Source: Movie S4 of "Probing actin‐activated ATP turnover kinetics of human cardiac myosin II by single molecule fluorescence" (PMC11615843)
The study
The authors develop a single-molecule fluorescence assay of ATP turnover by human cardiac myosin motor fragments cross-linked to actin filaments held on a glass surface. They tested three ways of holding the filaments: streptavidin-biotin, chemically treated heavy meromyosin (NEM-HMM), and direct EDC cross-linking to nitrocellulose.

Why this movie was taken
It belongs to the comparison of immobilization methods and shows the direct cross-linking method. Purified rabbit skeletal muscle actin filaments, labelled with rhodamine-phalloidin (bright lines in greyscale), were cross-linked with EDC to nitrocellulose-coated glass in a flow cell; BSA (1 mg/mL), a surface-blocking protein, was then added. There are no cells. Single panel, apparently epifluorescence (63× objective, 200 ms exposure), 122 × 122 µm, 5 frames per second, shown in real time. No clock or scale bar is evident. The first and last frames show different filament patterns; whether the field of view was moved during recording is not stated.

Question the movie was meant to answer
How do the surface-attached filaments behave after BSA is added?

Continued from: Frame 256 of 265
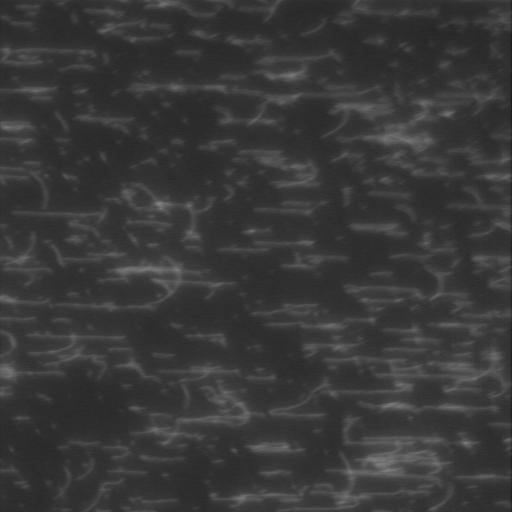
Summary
Actin filaments are fixed to glass so that single myosin motors can be watched using ATP on a still track. Rhodamine-phalloidin stabilizes the filaments and makes them visible, EDC should bond them to nitrocellulose, and BSA covers the bare surface. For about the first 8 s the filaments kept their places while their signal fell by more than half, most likely by photobleaching. The view then moved about 70 µm, and recognizable filaments kept their shapes and spacing. Further densely covered areas followed, with a fast sweep near 25 s, sharp filaments again near 26 s, and more travel until about 31 s.

From about 32 s the stage appears to have stayed at rest while the focus moved. One crowded area was sharp near 33 s. A fainter, different set of filaments appeared near 37 s, probably on another surface such as the opposite wall of the flow cell. A mostly featureless glow followed from about 38 s, and clouds from both layers reappeared in their old places near 43 s. At 46.2 s the crowded area returned with the same hooks, junctions and short fragments, which stayed put through focus changes and fading until about 51 s. The image then goes dark.

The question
Largely answered for seconds to tens of seconds. After BSA the filaments stay on the glass, keep their bends and spacing, and show no visible peeling, sliding or wash-off. The best evidence is the same area in frames 165 and 232–256: nearly all matched filaments and fragments are retained over about 18 s. Frames 1–41 (fading in place), 41–45 and 61–64 (rigid displacement) and 94–124 (clusters staying put) support it. The glow in frames 188–215 and 218–228 is uninformative by itself.

In the paper's other movies after BSA, the NEM-HMM filaments I could match also held over about 11 s, while those held by streptavidin changed more and the caption reports increased detachment. Dimmer dye limits that comparison. There is no view before BSA, so early loss would be missed, as would release slower than about 20 s. Blur hides submicrometre bending, and the movie cannot show that the bonds are covalent.

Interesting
1. Many hairpins and hooks seem to have their closed ends facing the same way along the alignment axis (frames 1, 184, 256). Flow probably folded partly anchored filaments as they bonded. I am only fairly sure of the pattern and less sure of the cause. Filming the landing and reversing the flow would test it.

2. Two different actin patterns appear at one stage position, and both kept their arrangement for seconds (frames 165 and 217; 184 and 216). I am confident there are two layers, less so that they are the chamber's two walls. If they are, actin attaches to both surfaces, which lowers what is left for the imaged one. A slow focus series through the chamber would test this.

3. Even short fragments stay put, suggesting closely spaced attachments; I am confident of the hold. There may be a cost: EDC activates carboxyl groups, and acidic residues around actin's N-terminal region help myosin make its first contact [PMC11242942]. Whether activity suffers here is a guess. Comparing myosin binding and ATP turnover on EDC-held and biotin-held actin would test this.

